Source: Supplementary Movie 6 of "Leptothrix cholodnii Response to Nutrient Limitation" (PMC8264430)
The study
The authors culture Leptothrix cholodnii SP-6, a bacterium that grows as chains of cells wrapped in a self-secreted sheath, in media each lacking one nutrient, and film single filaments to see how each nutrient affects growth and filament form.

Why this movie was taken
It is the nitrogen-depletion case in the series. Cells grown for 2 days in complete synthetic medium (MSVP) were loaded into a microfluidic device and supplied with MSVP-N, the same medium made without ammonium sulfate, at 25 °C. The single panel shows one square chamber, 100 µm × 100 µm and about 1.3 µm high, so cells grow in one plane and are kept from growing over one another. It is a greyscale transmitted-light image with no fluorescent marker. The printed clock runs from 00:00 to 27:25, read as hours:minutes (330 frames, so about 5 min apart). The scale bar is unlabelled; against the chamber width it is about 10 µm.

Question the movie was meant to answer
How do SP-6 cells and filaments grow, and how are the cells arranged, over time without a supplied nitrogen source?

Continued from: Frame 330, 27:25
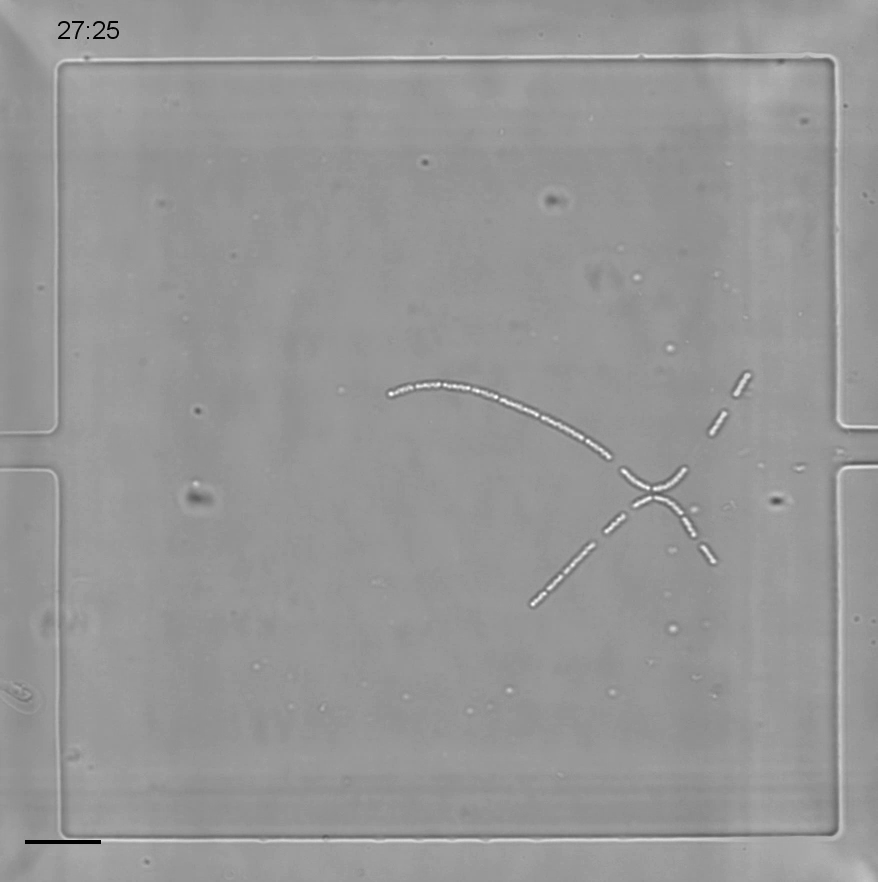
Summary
*Leptothrix cholodnii* cells elongate, divide and stay end to end within a secreted sheath, so growth anywhere in the chain lengthens the filament. Without supplied ammonium, that growth faded over many hours instead of stopping at once. The longer chain nearly doubled by 03:30, then gained about 1.5-fold by 06:55 and only 1.1-fold between 10:30 and 14:00. Internal nitrogen, recycled protein or medium traces probably paid for this. Outer ends stayed anchored; cells grew along the whole chain, fastest near the anchor, and slid through the bends where the two chains had met.

Soon after 10:30, cells in the longer chain separated as growth weakened; a comparable gap opened in the shorter chain by 21:00. Two faint parallel lines, best read as the walls of an emptied sheath, bridged the longer chain's gap by 17:30. Cell groups shuttled back and forth but drifted outward, so filament span kept rising with little new cell length. By 27:25 elongation had effectively stopped, leaving about 47 and 28 µm of cells from 10 and 7 µm. No lysis was visible.

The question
This movie answers the question largely. Cells grow for roughly two doublings in length without supplied nitrogen, slow progressively and nearly stop by 21:00–27:25. In complete medium (Supplementary Movie 1) chains instead keep doubling about every 2.2–2.4 h to nearly 09:00 and show no wide gaps by 10:30. Arrangement here changes from continuous chains (00:00–10:30) to one gap (14:00), a gap in each filament (21:00), then several short, aligned groups with long continuous runs in the free arms (27:25). Growth and filament extension therefore become uncoupled. Gaps also open in the carbon-free and phosphate-free movies, so they are not specific to nitrogen.

The movie does not show why. Nitrogen is unmeasured, there are only two filaments, and the complete-medium movie ends at 10:30, before most gaps formed here. It cannot establish what opens the gaps, that sheath secretion continued, or that arrested cells remain viable.

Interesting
1. Gaps form in the anchored arms and near the bends, while the free ends remain continuous for about 30 and 11 µm. Friction at anchors and bends may concentrate tension there. The pattern is clear, but the cause is uncertain with two filaments. Test by comparing straight, bent and unanchored filaments, with labelled sheath.

2. Cell groups shuttle inside the sheath from about 17:00, and the longer filament's first gap shrinks from about 7.4 to 5.4 µm after 24:30. The two filaments do not move in step, which argues against a shared flow; elastic recoil or active motility are left. The reversals are well supported; the driver is unknown. Test by stopping flow, and with sheathless or motility mutants.

3. Refractile spots persist after elongation stops. Cells with carbon but little nitrogen may keep or add polyhydroxybutyrate, as many bacteria do. Confidence is low, because the spots are unidentified and focus-sensitive. Test with Nile red and polyphosphate stains, then restore ammonium and follow regrowth.

